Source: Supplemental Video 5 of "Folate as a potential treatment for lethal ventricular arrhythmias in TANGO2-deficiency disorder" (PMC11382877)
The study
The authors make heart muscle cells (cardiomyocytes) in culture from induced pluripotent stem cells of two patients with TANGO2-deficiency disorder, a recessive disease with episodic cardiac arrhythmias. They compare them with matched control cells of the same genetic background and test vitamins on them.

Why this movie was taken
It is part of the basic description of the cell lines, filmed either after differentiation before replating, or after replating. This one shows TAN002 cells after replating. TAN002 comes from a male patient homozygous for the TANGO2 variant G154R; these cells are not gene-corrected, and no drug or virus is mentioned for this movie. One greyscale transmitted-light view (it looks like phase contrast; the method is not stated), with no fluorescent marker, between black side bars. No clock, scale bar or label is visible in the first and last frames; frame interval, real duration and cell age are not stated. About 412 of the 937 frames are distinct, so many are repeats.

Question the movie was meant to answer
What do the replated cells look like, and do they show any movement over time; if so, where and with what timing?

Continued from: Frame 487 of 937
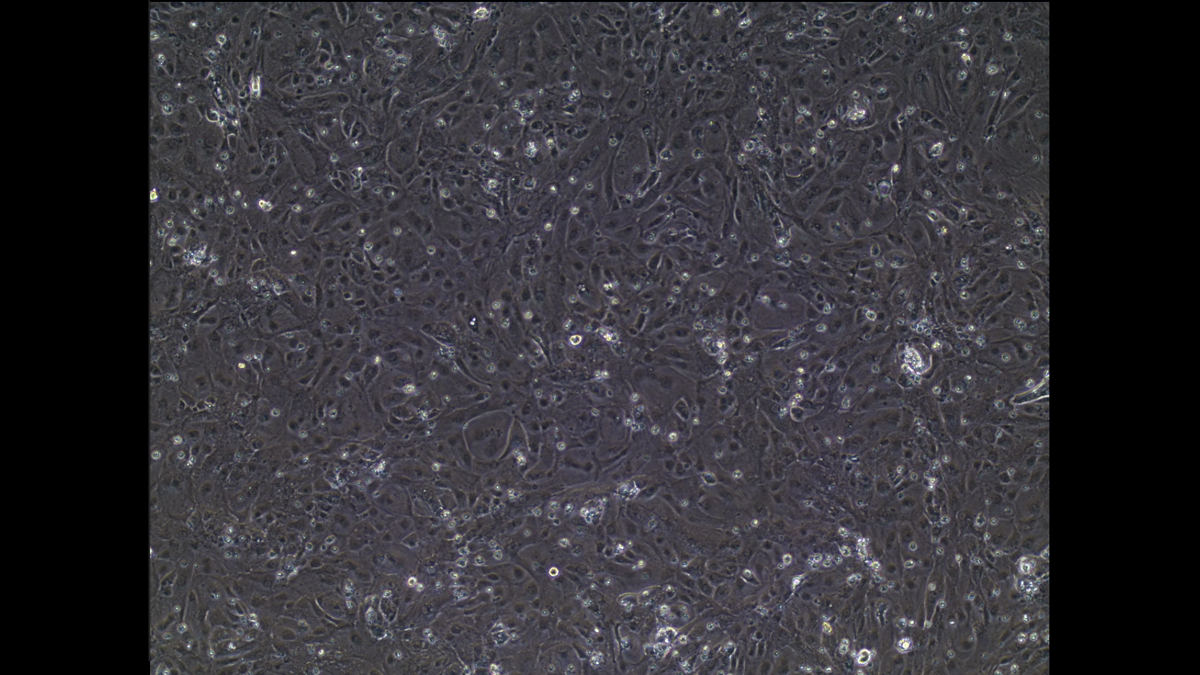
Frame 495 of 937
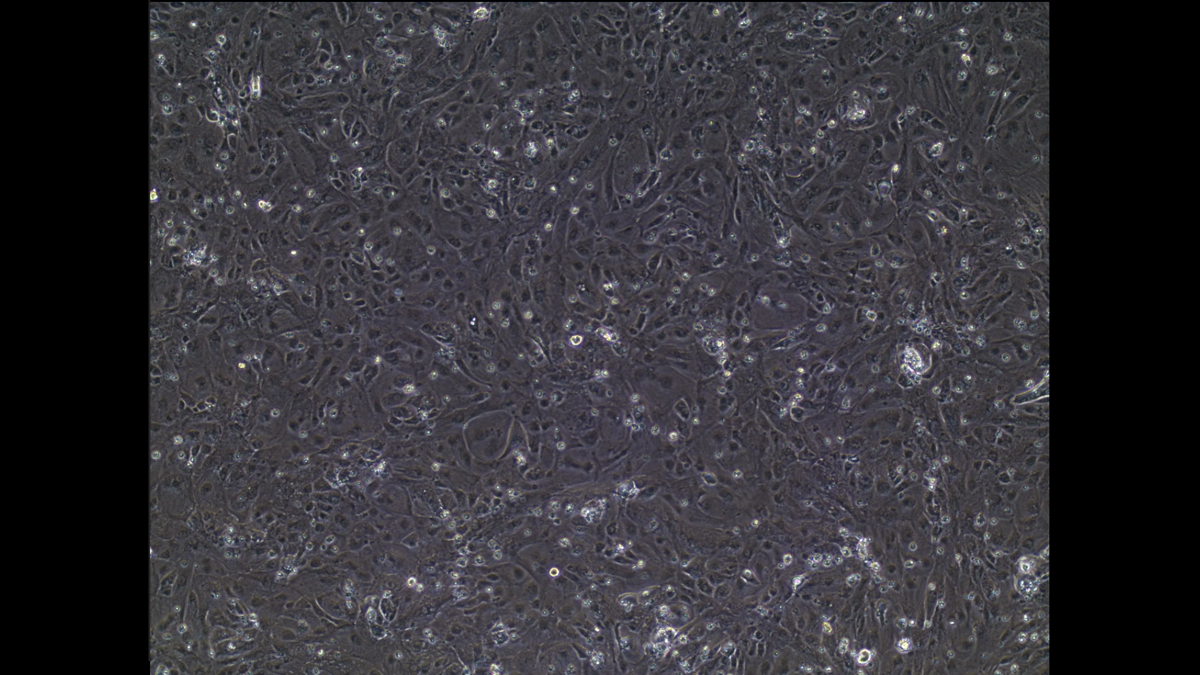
The patient's sheet makes its fourth beat. Between these moments cells and attached bodies across the whole field shift together to more than nine tenths of full displacement, about 150 frames after the third beat. The spacing of 150, 148 and 150 frames describes a steady rhythm.

The crisper look of the nuclei and borders belongs mostly to this movement, which is small and easily mistaken for image quality. The broad polygonal cell and its wedge-shaped neighbour again move hardly at all, while patches on other parts of the sheet are pulled clearly.

The bodies in the string below the large clump move more than in the first beats, and this follows a rest in which that spot did not twitch on its own. A longer undisturbed rest could let calcium stores refill and strengthen the pull, but a single comparison makes this only a guess.

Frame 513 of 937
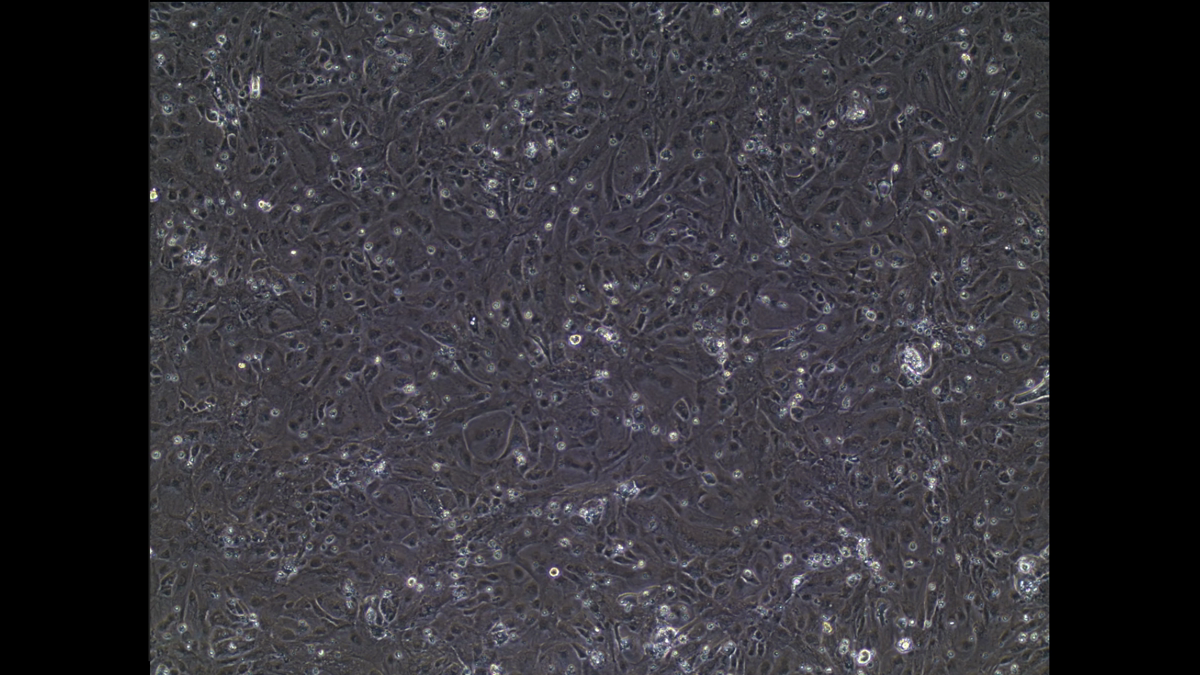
The patient's sheet is at the height of its fourth contraction and then starts to let go. The cells hold full displacement until about frame 507 and fall to about half of the peak pattern by frame 509, where they remain at frame 513.

The short plateau followed by a sharp fall suggests that many cardiomyocytes relax nearly together, which well-coupled cells sharing one action potential would do. The fall is stepwise because frames are repeated, so the true speed of relaxation cannot be read from it.

The string of bodies below the large clump moves visibly with its neighbours, while the large clump itself hardly moves. The clump may rest on passive cells, or be anchored where pulls from several sides balance.

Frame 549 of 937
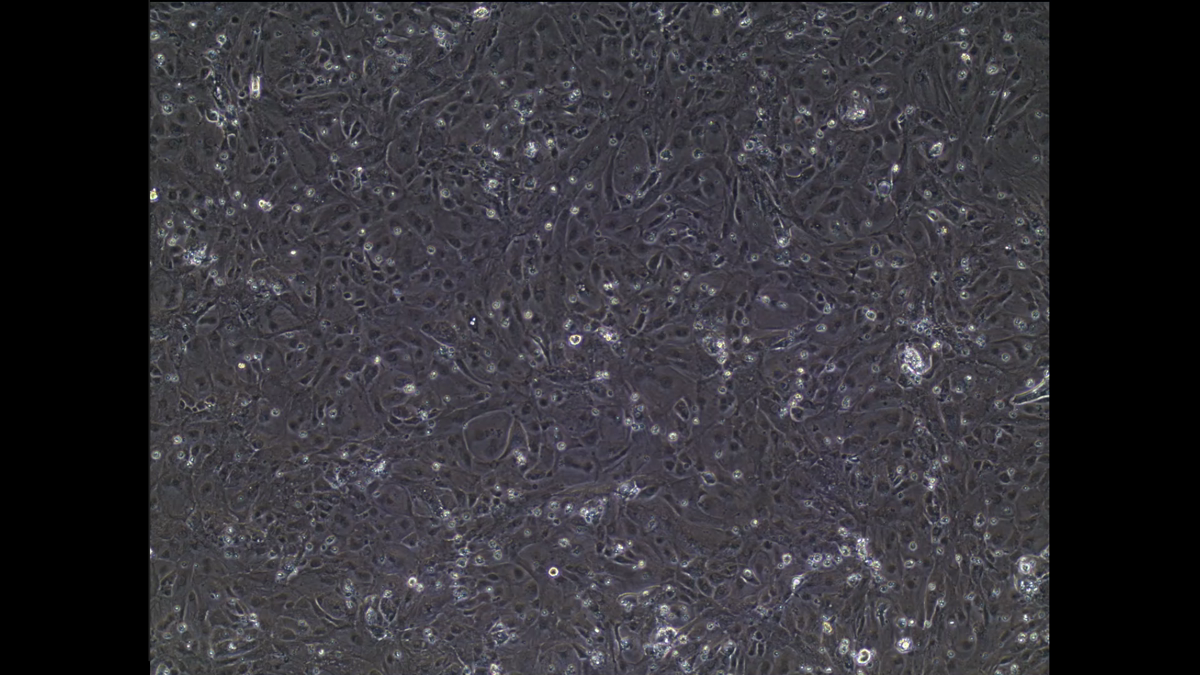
The patient's sheet goes through the slow part of relaxation after its fourth beat. The peak pattern is nearly gone by about frame 515, yet many cells are still shifted in the second pattern, and by frame 549 the remaining displacement has fallen to roughly half of the typical peak.

A gradual return of this kind fits cells whose calcium falls slowly, or passive stretched neighbours recoiling against adhesions; the movie shows only the motion. In the string of bodies the shift rises again slightly between about frames 523 and 541 before it fades, so this spot relaxes less smoothly than the sheet around it.

The softening of fine texture over this interval partly follows the relaxation, although some of it comes from the recording, including one abrupt change near frame 539.

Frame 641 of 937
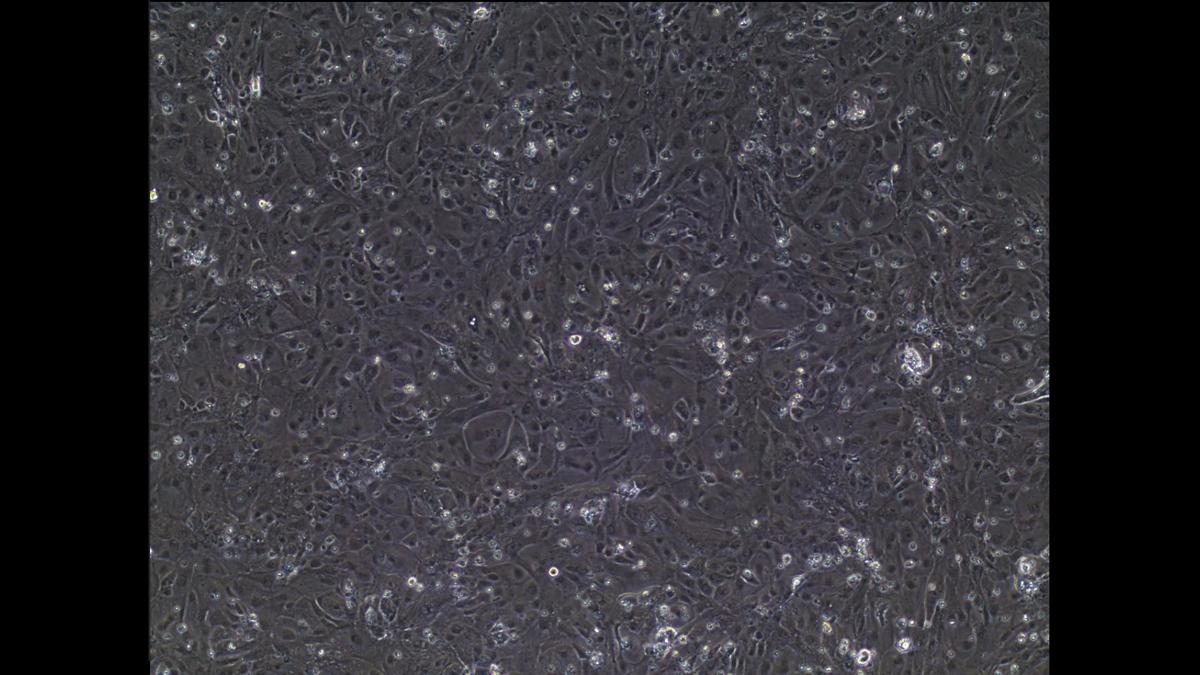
The patient's sheet finishes relaxing by about frame 570, then rests with its cells in the same places as before, and begins a fifth beat at the end. From frame 637 the cells along one edge of the field shift while the rest still lies quiet.

The return to the same arrangement after each of four beats shows that the pull is reversible and that contacts and adhesion are not being worn away. A steady rest of this length argues against frequent extra beats of the whole sheet.

The small patch above the string of bodies shifts again from about frame 619 to 641, late in the rest as in the earlier cycles. Because it keeps returning shortly before a beat, it could be a cell close to threshold, or one that contracts on its own slightly faster rhythm. It is unlikely to be the pacemaker of the sheet, as the nearby cells wait for the main beat. The spot in the string stays quiet in this rest.

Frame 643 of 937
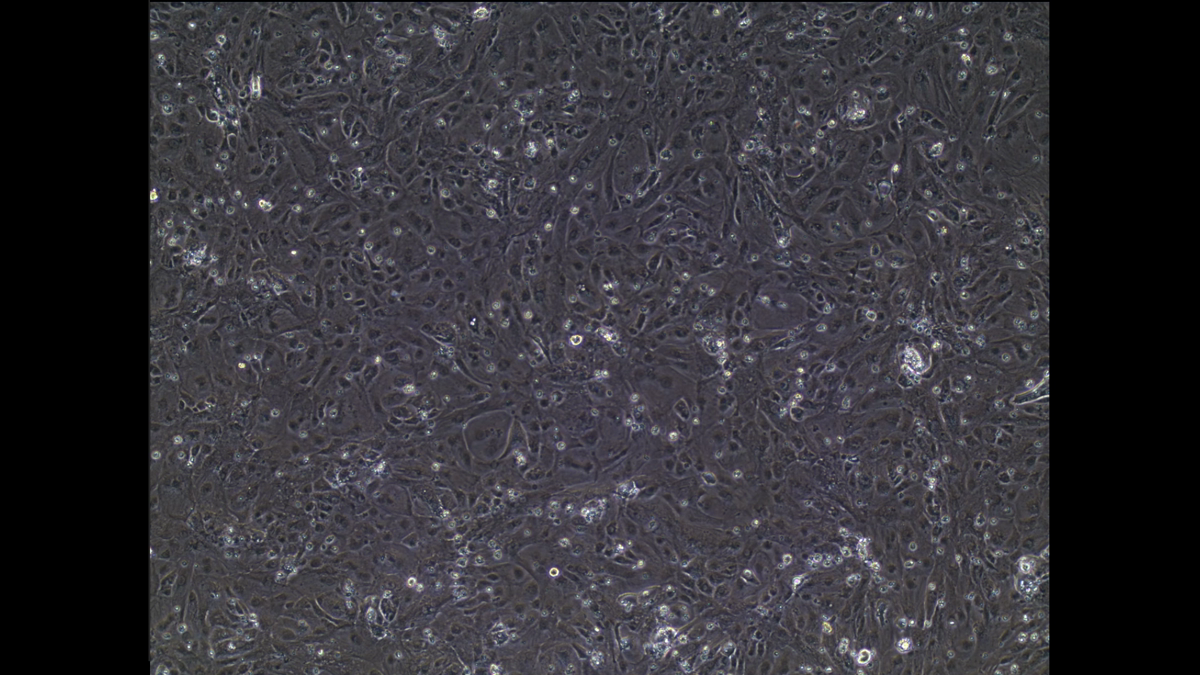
The patient's sheet makes its fifth beat in this two-frame step. Displacement across the field rises from about a tenth to almost nine tenths of its peak, 148 frames after the fourth beat. The sheet beats as one unit: cells in every part of the field take part at nearly the same moment, while a few single places also move on their own between beats.

Nuclei and edges look crisper as the cells move, and the attached bodies shift with them. The pattern of directions is nearly the same as in the earlier beats, which a change of focus or image quality would not produce.

The broad polygonal cell beside its wedge-shaped neighbour again moves very little. Its large, flat shape and lack of movement fit a non-muscle or poorly contractile cell, though firm attachment would look alike.

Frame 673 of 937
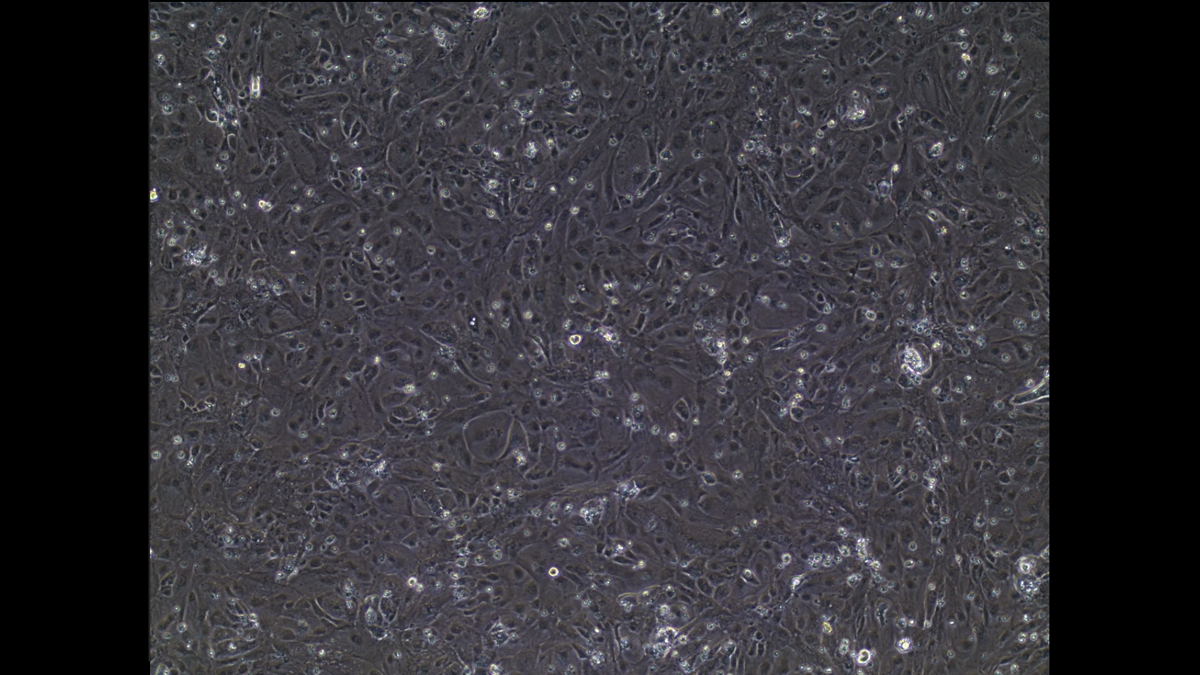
The patient's sheet reaches the peak of its fifth contraction near frame 651 and holds it until about frame 655. The cells then release in steps, so that most of the peak pattern is lost by about frame 665, and the slower second pattern dominates at frame 673, with roughly three quarters of the typical peak displacement still to recover.

The sequence of rise, brief hold, sharp partial release and slow tail is now the same in five beats. Such repeatability suggests stable excitation and calcium handling from beat to beat in this culture, although neither is recorded.

The string of bodies below the large clump shifts strongly again, after another rest without a twitch of its own. This fits the guess that an undisturbed rest strengthens the pull at that spot. Passive cells between the landmarks are moved and return without losing contact.

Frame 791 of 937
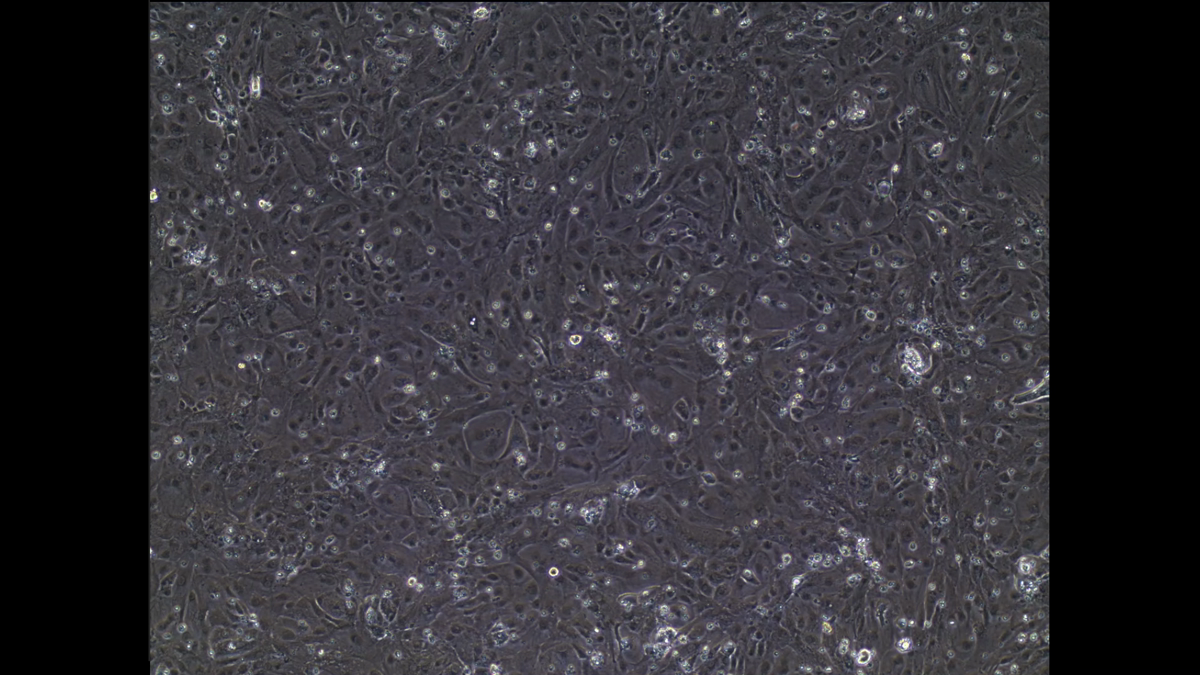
The patient's sheet relaxes fully from its fifth beat, rests, and is on the point of beating again. The slow shifts fade by about frame 720, most cells then lie still for more than sixty frames, and from about frame 785 the cells along one edge begin to move slightly.

Local activity interrupts the quiet. The small group far from the large clump shifts again near frame 697, before relaxation is over; the spot in the string of bodies twitches near frame 751; and the small patch above the string shifts from about frame 775. None of these draws in the rest of the sheet, so they probably are single cells or small islands that fire or release calcium without exciting enough neighbours.

A few rounded bodies creep in one direction throughout this interval; they are loose and drifting, in contrast to the many that stay fixed and follow the beats. No cells retract or detach, and no lasting contracture develops.

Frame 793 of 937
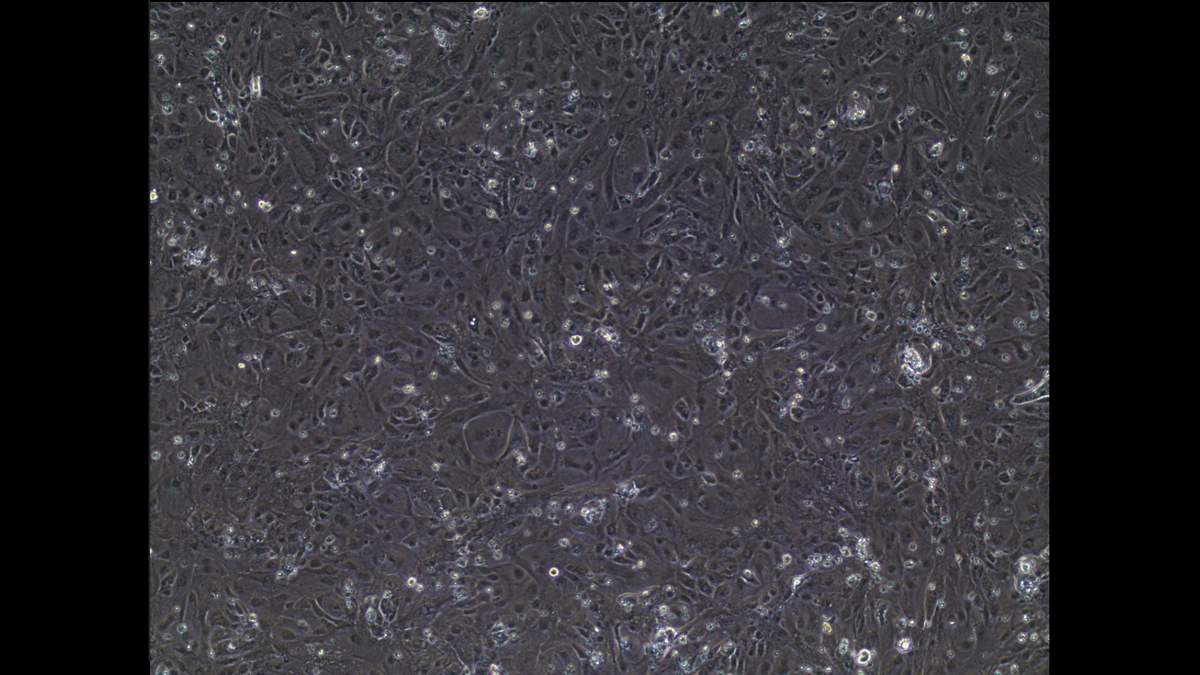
The patient's sheet makes its sixth beat. In this two-frame step the displacement rises from near rest to about three quarters of its peak in all parts of the field, though less on the side opposite the edge that moved first. It comes 150 frames after the fifth beat, so the five intervals all lie between 148 and 150 frames.

This near-constant spacing, with only 6 to 8 frames of timing precision because frames repeat, suggests one dominant spontaneous pacemaker driving well-coupled cells. The movie does not show where that pacemaker lies.

The crisper nuclei and borders again go with real displacement of the attached bodies elsewhere in the sheet. The broad polygonal cell and its wedge-shaped neighbour stay nearly still, so looking only at them would miss the beat.

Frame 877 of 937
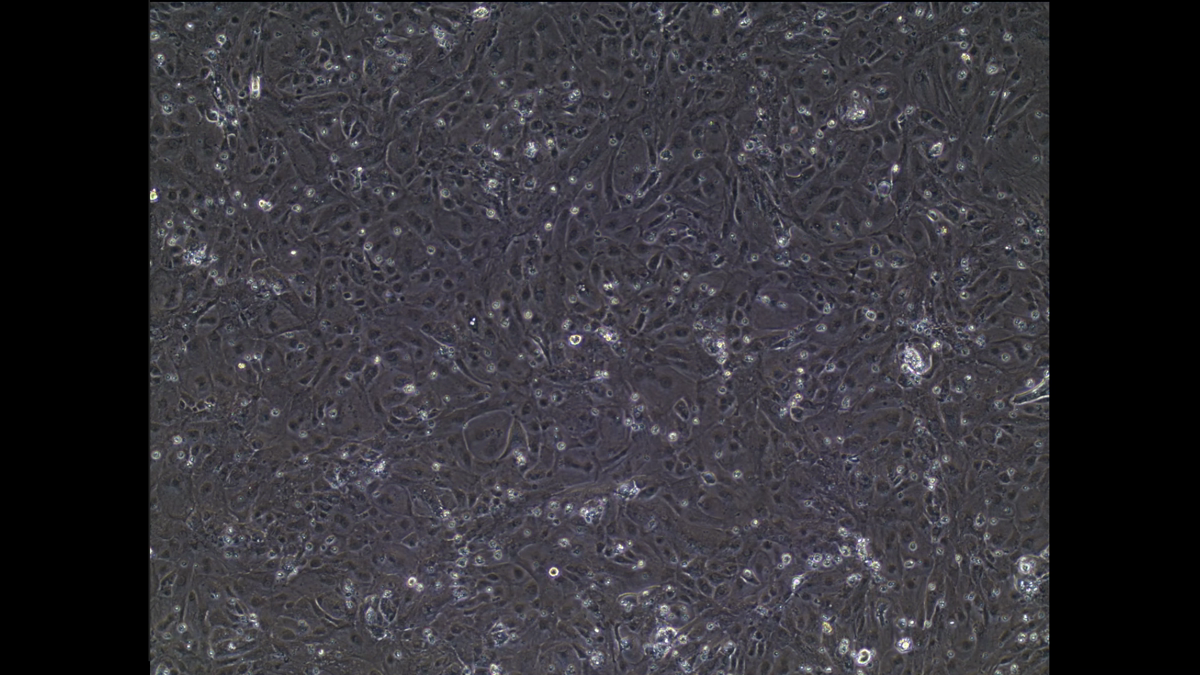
The patient's sheet completes its sixth beat. The cells reach peak displacement near frames 799 to 805, lose most of the peak pattern by about frame 821, and recover more slowly until about frame 865, after which most of the layer is at rest.

Its size, directions and time course match the earlier beats, so the contraction shows no sign of weakening or of building contracture over the recording. Calcium stores and energy supply are apparently sufficient for this slow, light work, although neither is measured.

The spot in the string of bodies shows a second, smaller rise near frame 835 while its surroundings relax. Relaxation is therefore less even there than in the rest of the sheet. Contacts and attachment are unchanged, and a few loose bodies keep drifting.

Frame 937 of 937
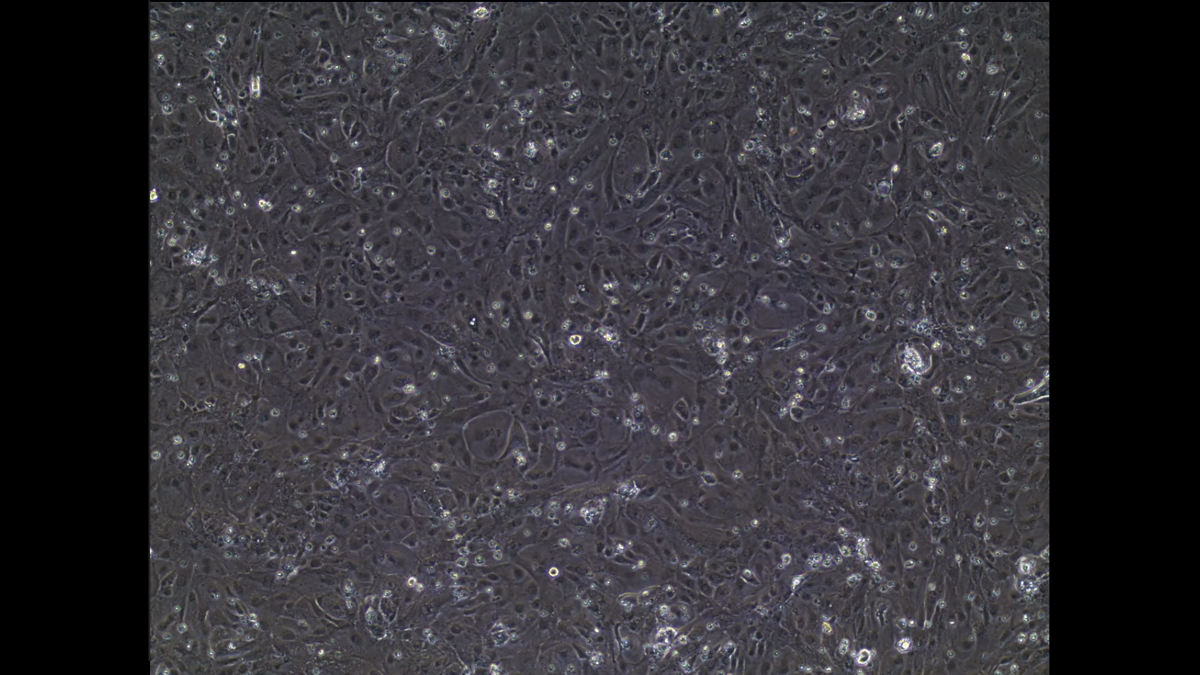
The patient's sheet ends the recording at rest, between its sixth beat and a seventh that, at the usual spacing, would have fallen just after the last frame. Only small places move: the spot in the string of bodies twitches near frame 895, and the small patch above it shifts from about frame 907 to the end, as it did late in earlier rests.

Across the movie the replated G154R cells form a stable, nearly confluent, mixed-shape sheet that beats six times, with onsets near frames 47, 197, 345, 495, 643 and 793. Each beat involves the whole field almost at once, is small, relaxes in a fast and a slow stage, and returns the cells to the same places. The uncorrected cells can therefore contract spontaneously, together and regularly over this short window.

Whether the uneven relaxation and the local twitches come from G154R, from immature cells or from mixed cell types is open. Calcium or voltage imaging, a sarcomere marker and the corrected cells measured in the same way would be needed.

